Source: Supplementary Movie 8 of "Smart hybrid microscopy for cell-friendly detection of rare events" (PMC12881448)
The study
The authors build a microscope that watches live cells in phase-contrast, which needs no fluorescent label, while a neural network scores each new image for a chosen rare event. When the score passes a threshold, the microscope adds fluorescence imaging; otherwise fluorescence stays off to spare the cell.

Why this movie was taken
It is one of four example time-lapses for the network trained to detect mitochondrial divisions and the constrictions that precede them. Cells are COS-7 (monkey kidney line) stained with MitoTracker, which marks mitochondria. Left: phase-contrast (gray), with the above-threshold event score overlaid in orange. Right: MitoTracker fluorescence (magenta), acquired only when triggered; the panel is black and labelled "inactive" when it is off. The paper identifies the tubular organelles in phase-contrast as mitochondria. Frames are 1 s apart, with a printed clock from 0 to 55 s. Scale bar 10 µm.

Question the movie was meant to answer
When and where, if at all, does the network flag an event, and what do the mitochondria do there before, during and after any fluorescence imaging?

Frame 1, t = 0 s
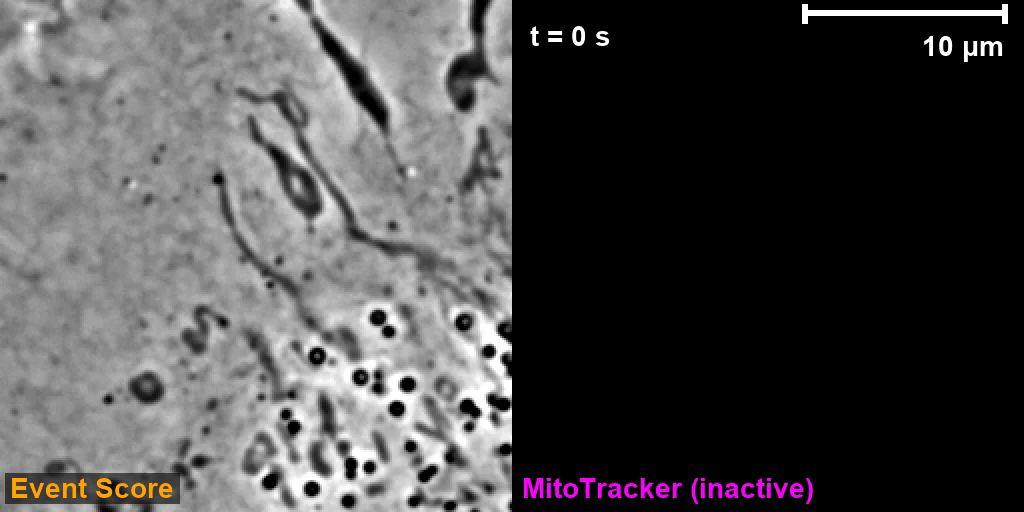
This is the thin margin of a COS-7 cell, where mitochondria spread out into a flat layer of cytoplasm. They are visible without a label because their dense, protein-rich contents delay light more than the surrounding cytosol. Long tubules reach outward from a thicker, crowded region packed with dark, round, haloed bodies, probably lipid droplets or lysosomes, and short mitochondrial pieces.

From other work, mitochondria in such cells are pulled along microtubules and balance fusion with fission. In fission, ER and actin help narrow the tubule, then Drp1, recruited by receptors such as Mff, assembles around it and uses GTP to constrict it, often within tens of seconds. Some constrictions relax without division, so a narrow site alone does not predict a cut. The experiment asks whether shape alone can reveal such sites early enough to switch on MitoTracker.

At 0 s the mitochondria vary widely in shape: slender tubules, one with a looped end, a neighbour that widens into a ring-like body, and a thick mitochondrion tapering to a fine tail. These width changes could be poised constrictions or simply stretching and swelling. No site carries an above-threshold score, and fluorescence is off. A single frame cannot show whether any mitochondrion is dividing.

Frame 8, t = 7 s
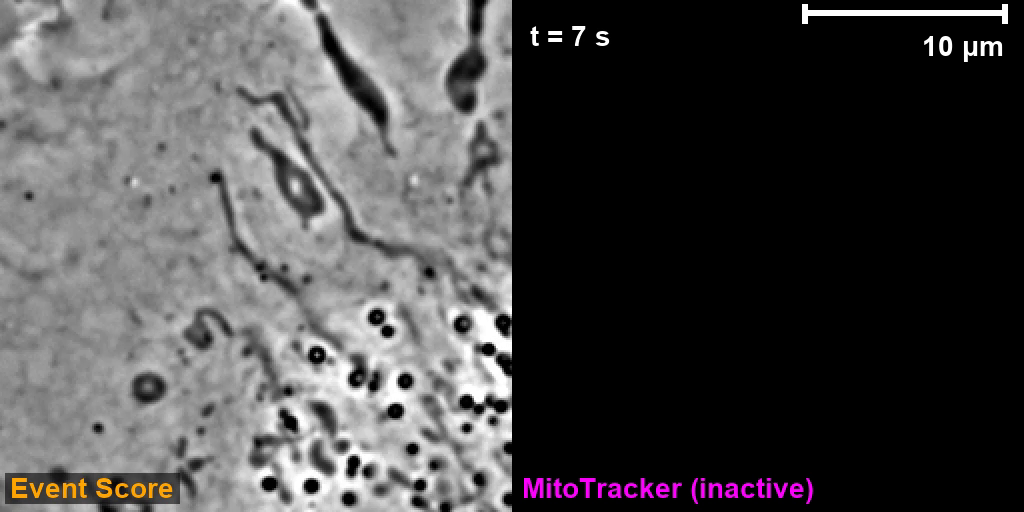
The mitochondria stay connected at the resolved sites while traffic and tension reshape them. The thick mitochondrion's fine tail, about 3 µm long, holds its reach until about 5 s, then shortens by roughly 2 µm within two seconds. A bright granule with a dark body beside it, which the tail's tip had been touching, stays behind. Recoil after the tail lost its grip on that granule or on a microtubule motor would explain this best; I cannot exclude that the dark body is a small piece of tail left behind. Its stout neighbour draws in a side projection and becomes more bulbous beneath a narrower neck, a candidate constriction that could equally come from swelling or stretching.

The curled mitochondrion bordering the crowded region opens from an S into a hook, probably as motors or cytoplasmic movement shift its ends. A small dark granule, perhaps a lysosome or lipid droplet, pauses, runs about 3 µm inward beside a long tubule, then stops near 5 s. This stop-and-go movement fits dynein transport on a microtubule. The network flags nothing and MitoTracker imaging stays off, so movement and narrow shapes alone have not triggered it.

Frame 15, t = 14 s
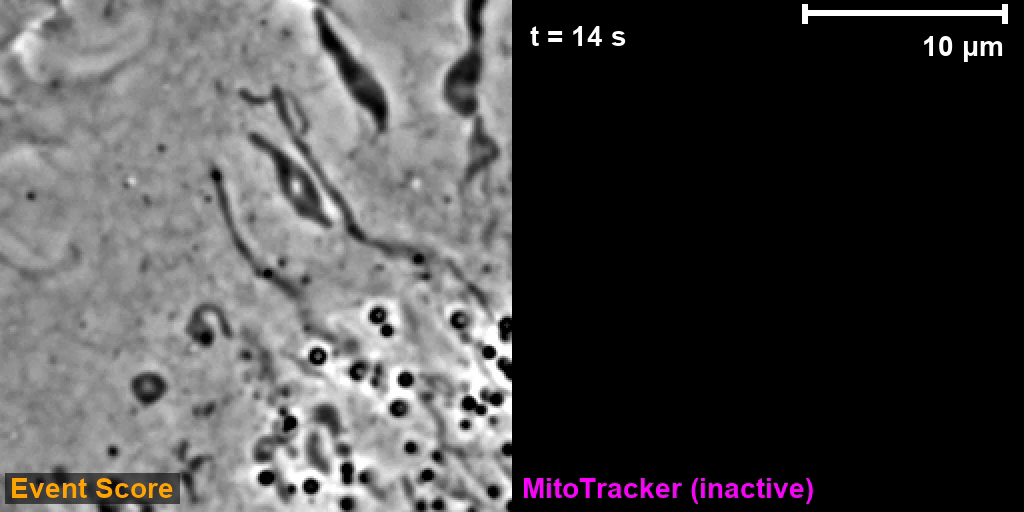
The network makes its first call of the movie at 13 s, a single spot where the thin outer arm meets the sharp bend of the long looped mitochondrion. The arm is slender there and probably under tension at the bend, as a pre-fission constriction would be, but it still seems to reach the bend at 14 s, and no separated fragment drifts away. The score has gone by 14 s and MitoTracker stays off, so this is a candidate constriction, or merely a kink, rather than a division.

The ring-bearing mitochondrion absorbs a small knob on its inner end by about 9 s, then by 12 s draws out a pointed tip toward the long tubule. The tip nearly touches the tubule at 13 s and pulls slightly away by 14 s. A motor or an ER contact could pull such a tip; fusion is not shown. The thick mitochondrion's tail is down to a short stub by 12 s, which fits retraction, although a thread too thin for phase-contrast could remain.

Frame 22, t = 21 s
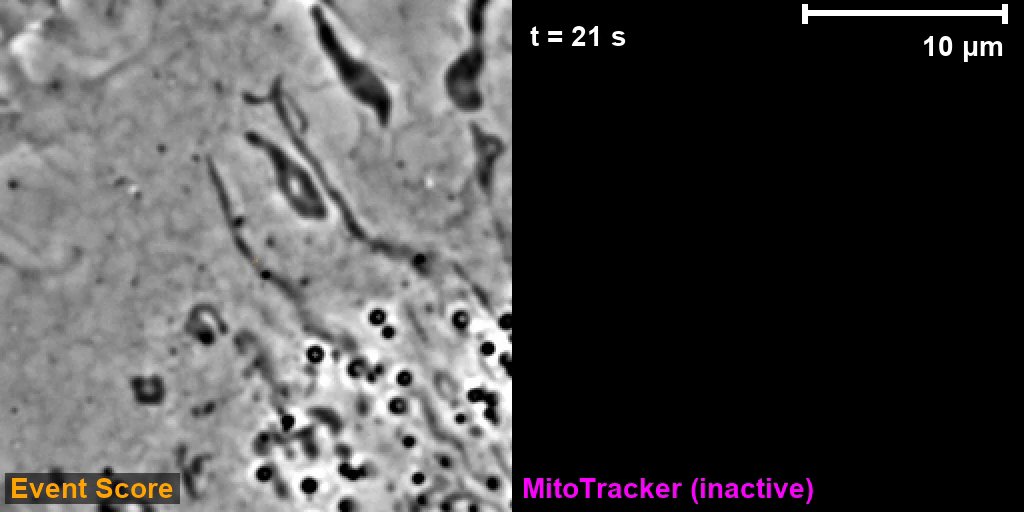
The slender tubule beside the ring-bearing mitochondrion becomes the strongest candidate so far: the network flags a spot on its outer half weakly at 17 s, strongly at 18 and 19 s, and faintly at 20 s. The tubule is thin there, with denser stretches on either side, as expected of an early constriction. By 21 s it still runs through the site with no separated fragment, so division is not shown. Only a faint score remains, about 1.9 µm further inward on the same tubule, and MitoTracker stays off.

A dark granule on the tubule's outer tip comes free around 16 s, lingers alongside, then jumps about 2.5 µm inward between 20 and 21 s, stopping beside the outer flagged site. A motor run on a neighbouring microtubule could do this, though it is about twice dynein's average of 1.2 µm/s in living human cells [PMC13016606]. The score came before the run, so the granule's arrival did not cause it.

The looped mitochondrion's arm, flagged at 13 s, is still joined at the bend, which now puts out a short new arm of its own; that earlier site therefore did not divide. The ring-bearing mitochondrion's pointed tip is blunt again by 16 s, without visible fusion.

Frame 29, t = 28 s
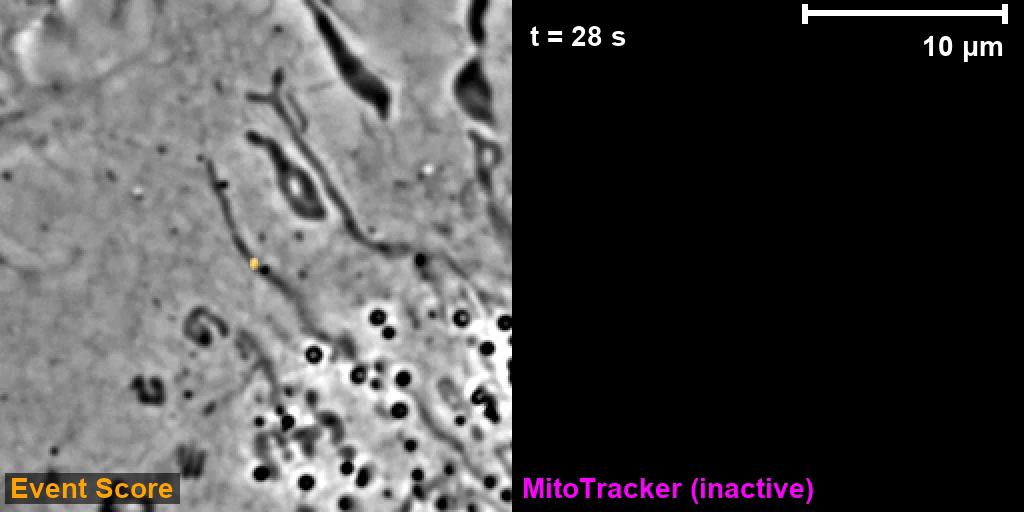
The slender tubule now holds a persistent candidate constriction at the inner site that was only faint at 21 s. The score stays weak through 23 s, then is present every second from 24 to 28 s, mostly strong, while the outer site scored at 17–20 s is silent. This persistence would suit a Drp1-driven constriction better than a passing kink, but the two sides neither recoil nor drift apart. In other cells, long-lived Drp1 assemblies can narrow a mitochondrion without cutting it [PMC4755738]. MitoTracker stays off despite the five-second run of scores.

The inner granule stays parked just inward of the site. In other cells, lysosomes are present at over half of fission sites [PMC8429648]; this granule might play that role, or its dark edge might exaggerate the narrowing. The granule that ran inward at 20–21 s now moves back outward along the tubule by almost 2 µm, mostly from 24 to 27 s, as kinesin could carry it, while the flagged site stays put.

In the crowded region, a score at 25–26 s falls between a short curved mitochondrion and a small body beside it; they already looked separate at 21 s, so this is no clear break. Nearer the margin, a small ring-like mitochondrion opens into a U, probably by uncurling.

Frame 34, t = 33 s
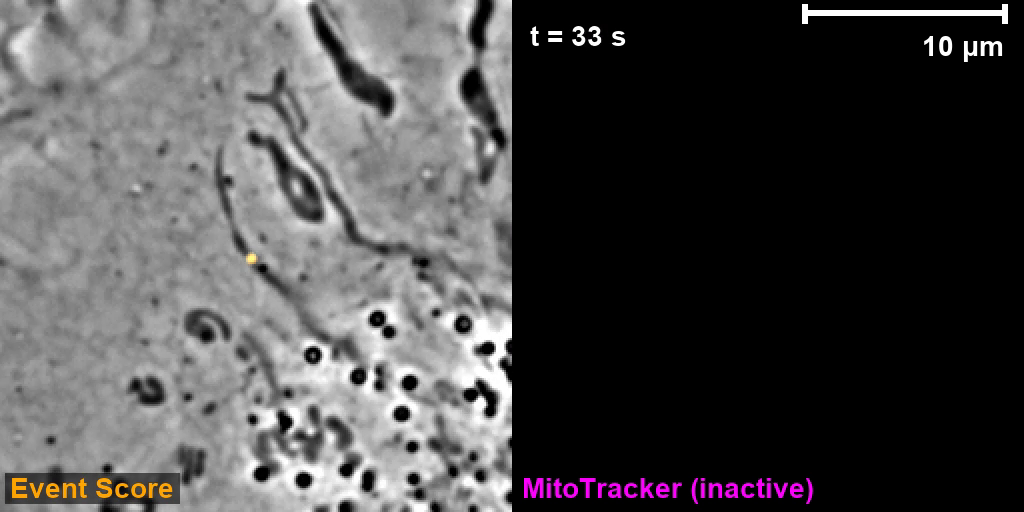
The slender tubule keeps its candidate constriction, but shows no completed division. The network's score at the inner site weakens at 29 s, almost vanishes at 30 s, then returns strongly from 31 to 33 s beside the parked granule. A real narrow neck near the detection limit could score this unevenly, as could small shifts of tubule and granule. The outer segment meanwhile draws out into a finer tip, bending and reaching about 0.8 µm further by 33 s, mostly in the last second. That suggests a motor pulling the tip, which could add tension at the narrow site, yet the two sides have not visibly parted.

Elsewhere, the stout bulbous mitochondrion slims and extends its inner end by just over 1 µm, so its bulge was reversible. The new tail reaches the ring-like mitochondrion below it, but contact or overlap alone does not show fusion. It scores nothing, and MitoTracker stays off, so membrane continuity at the flagged site remains untested by fluorescence.

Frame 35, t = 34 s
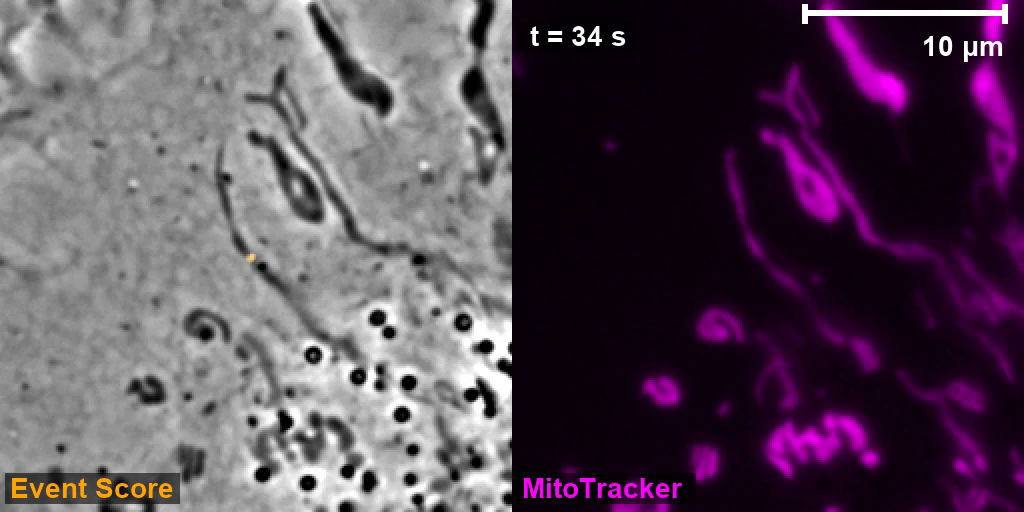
The slender tubule's candidate constriction can now be checked by MitoTracker, as fluorescence switches on for the first time after three seconds of strong score; the score is weaker but still there. The dye shows two narrow points, one on each side of a brighter stretch and nearly 2 µm apart. The inner is the site flagged now; the outer is the site flagged at 17–20 s. At each the mitochondrial signal falls to about 40% of the bright stretch between them, yet still bridges the site. This supports two real narrowings without a resolved cut, although blur could hide a tiny gap and the stain does not show whether Drp1 is present. The parked granule has no bright MitoTracker spot of its own, so it is probably a lysosome or lipid droplet, as are the unstained round bodies in the crowded region.

The thick mitochondrion bears a very faint thread about 2.5 µm long, almost invisible in phase-contrast: either its earlier tail thinned without being lost, or a new one has grown. The looped mitochondrion's flagged arm, the new arm and the bend are joined in a continuous Y. The ring-bearing mitochondrion has a real stain-free hole and a small outer knob on a narrow neck, which remains unflagged.

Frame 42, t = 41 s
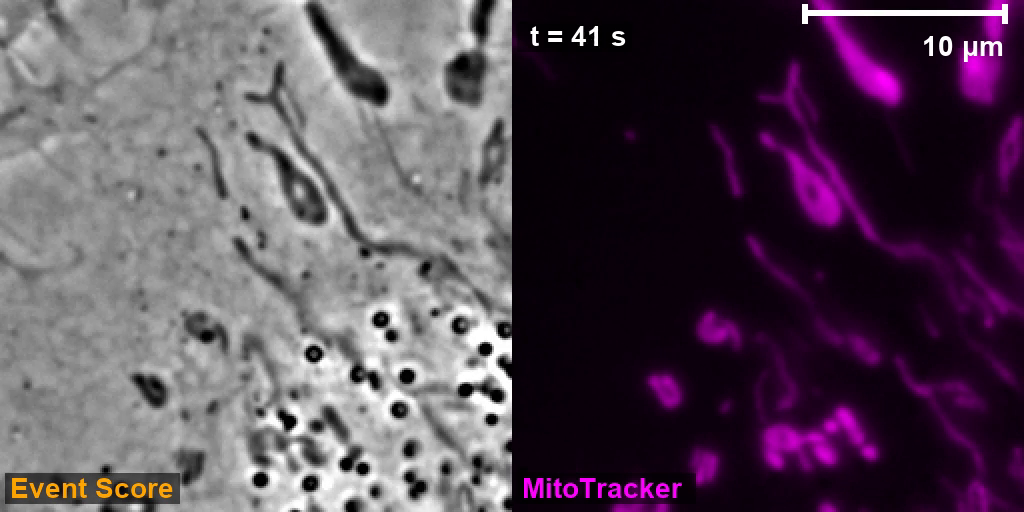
The slender tubule divides, the first completed mitochondrial fission resolved here, and it does so at its outer narrow point. The score at the inner site fades out after 34 s, but at 37 s the network flags the outer site again, the same place it flagged at 17–20 s. MitoTracker thins at that site from 34 to 37 s while still bridging it; by 38 s both MitoTracker and phase-contrast show a gap of about 0.8 µm, which reaches roughly 2 µm by 41 s. The network therefore marked the exact point of the cut within the second before it opened. The inner site, scored for longest, does not cut: its stain recovers slightly, so that constriction relaxes.

The inner piece's new end hardly moves, while the outer daughter travels outward by about 1.3 µm, as kinesin pulling on it could explain. The clean ends and separation fit Drp1-driven scission, with pulling perhaps helping, but Drp1 itself is not labelled. A granule enters the gap only after the break, so it did not mark the cut.

The stout mitochondrion rounds up and withdraws from its ring-like neighbour, so their earlier contact was not lasting fusion.

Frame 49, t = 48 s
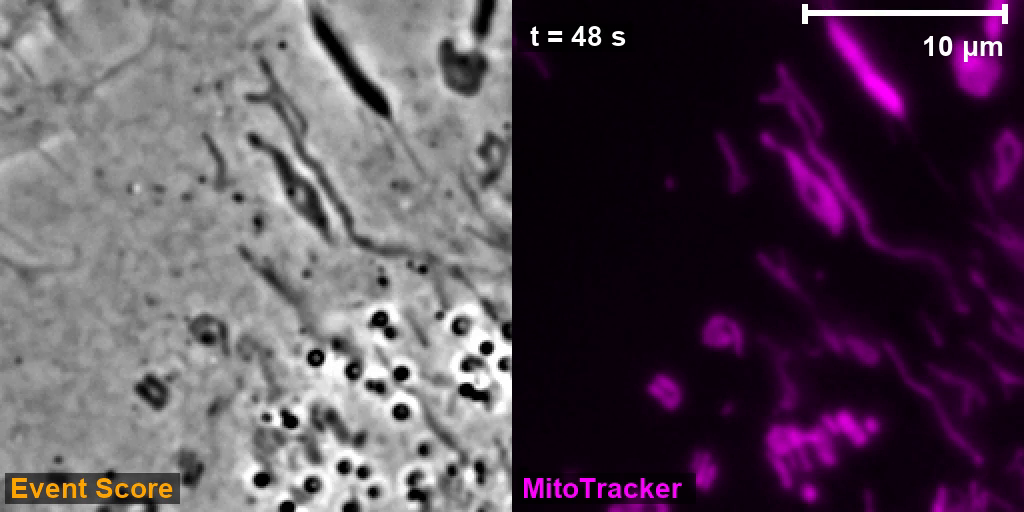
The fission holds: the outer daughter and inner piece do not rejoin, and their gap widens from about 2 to roughly 3.5 µm. The outer daughter stops travelling outward and shortens from about 3.6 to 2.2 µm by 45 s, then lengthens again to about 3 µm by 47–48 s with its inner end hooked. The inner piece draws back by about 1 µm, its blunt, bright cap becomes a thinner, dimmer tip, and by 48 s a faint side branch appears near that end. Once the link is cut, each piece can shorten and reshape independently, under its own membrane tension and motor attachments.

The thick mitochondrion changes without dividing. Its bulbous end narrows from 43 s and is a tapered rod by 46 s, while its MitoTracker-stained thread lengthens from about 3.3 µm at 41 s to 5.5 µm by 44 s. A second thread leaves the same end by 47 s, and at 48 s one of the two is a stub. In other COS-7 cells, KIF5B pulls out thin tubules that rapidly extend and retract like this [PMC7478960]; the motor is not shown here. The ring-bearing mitochondrion again grows a pointed inner tip while its hole narrows, suggesting a repeated pull at the same end.

No new score appears while MitoTracker stays on, consistent with reshaping alone not counting as an event.

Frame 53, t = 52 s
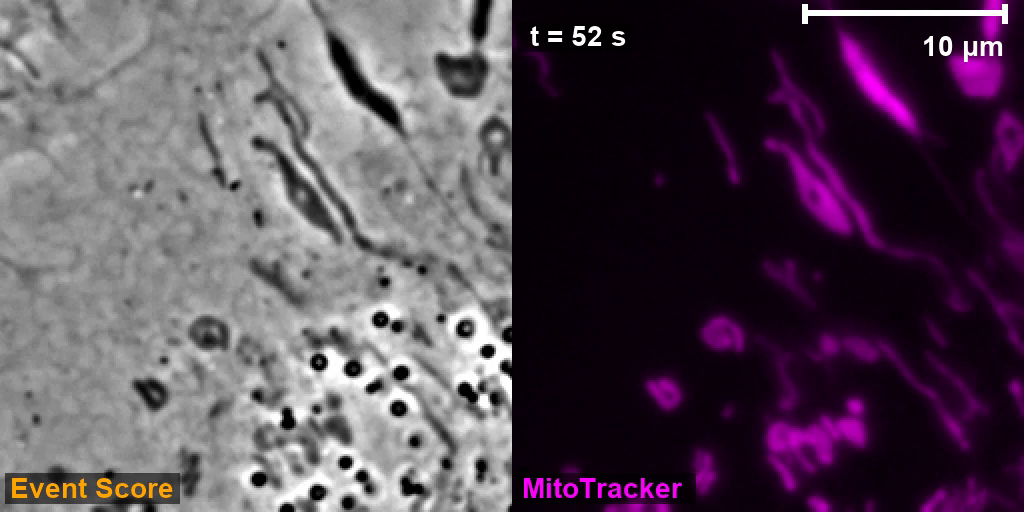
The inner piece left by the fission may divide a second time at 52 s, this time without being flagged. Its inner end runs faintly into the crowded region, and MitoTracker still bridges that link from 48 to 51 s; at 52 s the signal there drops, leaving a dim stretch of about 1 µm. In phase-contrast the end already looks short by 50 s, so phase-contrast alone would have dated the break too early. Because the link was so faint and the loss is seen in one image, two overlapping mitochondria pulling apart, or a stretch leaving focus, could look the same. Near its outer end the piece now carries a clear side branch.

The outer daughter loses its hook by 50 s and straightens, regaining roughly 3.5 µm as its outer tip moves outward. This reversible shortening suggests that motors are again pulling it taut. Its gap from the inner piece widens to about 4 µm, so the first division holds.

The thick mitochondrion's dense body shifts inward by almost 1 µm and tapers at both ends as its outer side thins. Its long thread persists, with a short side thread near its base at 52 s, consistent with contents shifting along a continuous tubule. MitoTracker imaging stays on without a new score.

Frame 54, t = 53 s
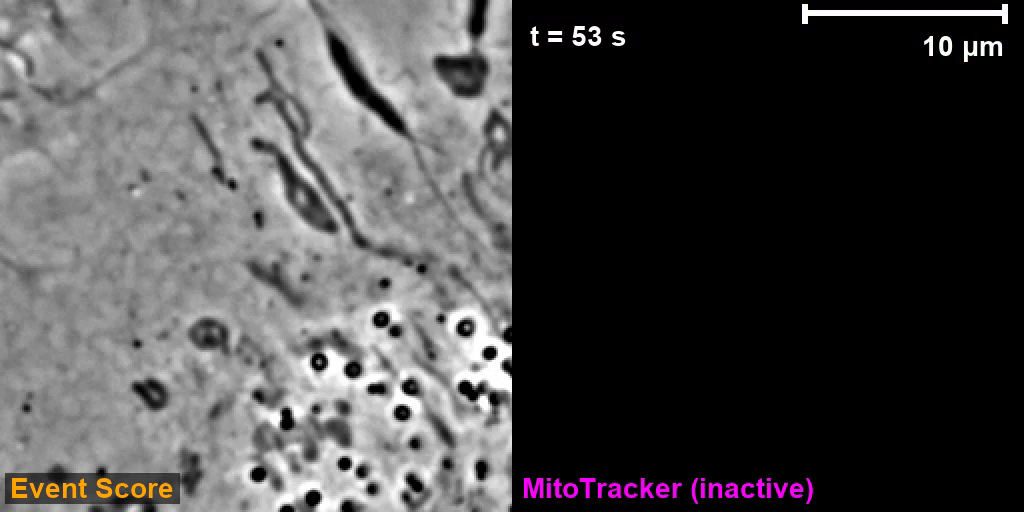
The mitochondria keep moving and reshaping in phase-contrast as MitoTracker imaging switches off. The dark panel means the dye is no longer being excited, not that the mitochondria lost their stain. Fluorescence ran from 34 to 52 s and outlasted the last score, at 37 s, by 15 s, long enough to capture the division and its aftermath. Two related recordings by the same authors also have single 19-frame bursts, so the stop probably reflects a set burst length rather than anything the mitochondria did.

The division still holds: the outer daughter lies about 4 µm from the inner piece, and its outer tip advances slightly, by roughly 0.4 µm, fitting continued pulling outward. Two dark granules sit by its inner end, so exactly where that end lies is now less certain. The inner piece's possible second break can no longer be tested, because its link was faint even with the dye.

The thick mitochondrion's dense end moves another 0.5 µm or so inward along its still-attached thread, which now visibly forks. The ring-bearing mitochondrion's inner end is blunt again, so its second pointed tip was also transient. No mitochondrion is flagged.

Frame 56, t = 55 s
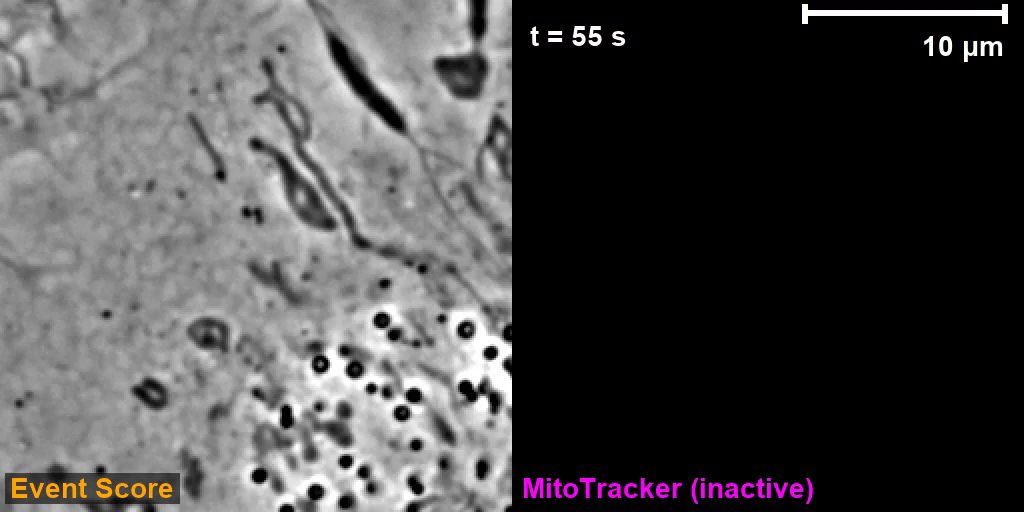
The division holds to the end of the movie: the two daughters stay apart and no mitochondrion is flagged, so MitoTracker stays off. One of the two granules near the outer daughter's inner end leaves between 54 and 55 s, running about 1.4 µm inward to join another dark body in the gap, a speed that fits dynein. Its departure shows that it was not part of the mitochondrion, and the gap is now about 4.5 µm. The other granule remains at that end.

The inner piece shows its side branch more clearly as a short Y, perhaps drawn out by a motor, but its possible second break stays unresolved. The thick mitochondrion's thread is a clear fork, as if two pulls act on it. The long looped mitochondrion's outermost tip shortens by about 0.5 µm over two seconds without leaving a visible fragment, as expected of retraction, and the arm flagged at 13 s is still attached.

Overall, the network flagged the point that divided, first at 17–20 s and again at 37 s, immediately before the cut opened; between those times it favoured a second constriction on the same tubule that relaxed. The other scored sites showed no visible division.

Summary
Mitochondria in this thin COS-7 margin are tubules that are continually pulled, bent and narrowed, probably by motors on microtubules and by membrane tension. In other work, Drp1 completes division at narrowed sites, but stable Drp1 assemblies often constrict a site without cutting it [PMC4755738]. Here, from 0 to 33 s, mitochondria retracted tails, uncurled and changed width without a visible cut, while small granules made motor-like runs. Brief scores appeared on the looped mitochondrion (13 s), faintly on the long tubule leading from it (20 s), and beside a short curved mitochondrion (25–26 s). The slender tubule scored at an outer site at 17–20 s, then at an inner site from 21 to 34 s. At 34 s MitoTracker showed both sites narrowed but continuous. The outer site was flagged again at 37 s and had parted by 38 s, while the inner one relaxed. The outer daughter moved outward while the inner piece's new end stayed nearly still, suggesting pulling on the outer part. The gap grew to about 4.5 µm by 55 s without rejoining. The thick and ring-bearing mitochondria reshaped without visible division.

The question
The movie answers this clearly for timing, place and outcome. The network flagged the eventual cut site at 17–20 s and again at 37 s; from 21 to 34 s it flagged another constriction nearly 2 µm further inward on the same tubule, and it was this one that was scoring when fluorescence began. MitoTracker was on from 34 to 52 s: the tubule was continuous through 37 s, parted by 38 s, and stayed parted. With fluorescence off again, phase-contrast showed the daughters still separate at 53 and 55 s. The scores at 13, 20 and 25–26 s led to no visible division and no fluorescence. Strong scores at 24–28 s also started no fluorescence, so the displayed score alone does not explain when imaging begins. The inner piece may have broken again at 52 s without a score, but one faint image does not settle it.

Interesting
1. One tubule held two constrictions, and the one scored for longest was not the one that cut. The outer thinned further from 34 to 37 s and broke; the inner widened slightly afterwards, perhaps because tension was released or because Drp1 matured only at the outer site. I am confident of the sequence, not the cause. Imaging labelled Drp1 and ER at high resolution would show whether Drp1 assembles at both sites.

2. The thick mitochondrion bears a very fine MitoTracker-stained thread that grew from about 2.5 µm at 34 s to 5.5 µm by 44 s, was joined by a second thread by 47 s and ended as a fork. It may be a tubule pulled by KIF5B, as described in COS-7 cells [PMC7478960]. Such tubules can retract or break off under tension [PMC10998583]; no break is seen here. Photoactivated matrix GFP would test continuity; KIF5B knockdown would test pulling.

3. Division released an outer piece of about 3.5 µm. One granule had been parked beside the inner constriction and another paused beside the eventual cut site at 21–23 s, but neither was there at the cut. In other work, lysosomes mark over half of divisions in HeLa cells [PMC8429648], and division near a tip can precede mitophagy. That fate is a guess here, since neither granule identity nor degradation is shown. LAMP1, membrane-potential and mitophagy reporters, followed for longer, would test it.

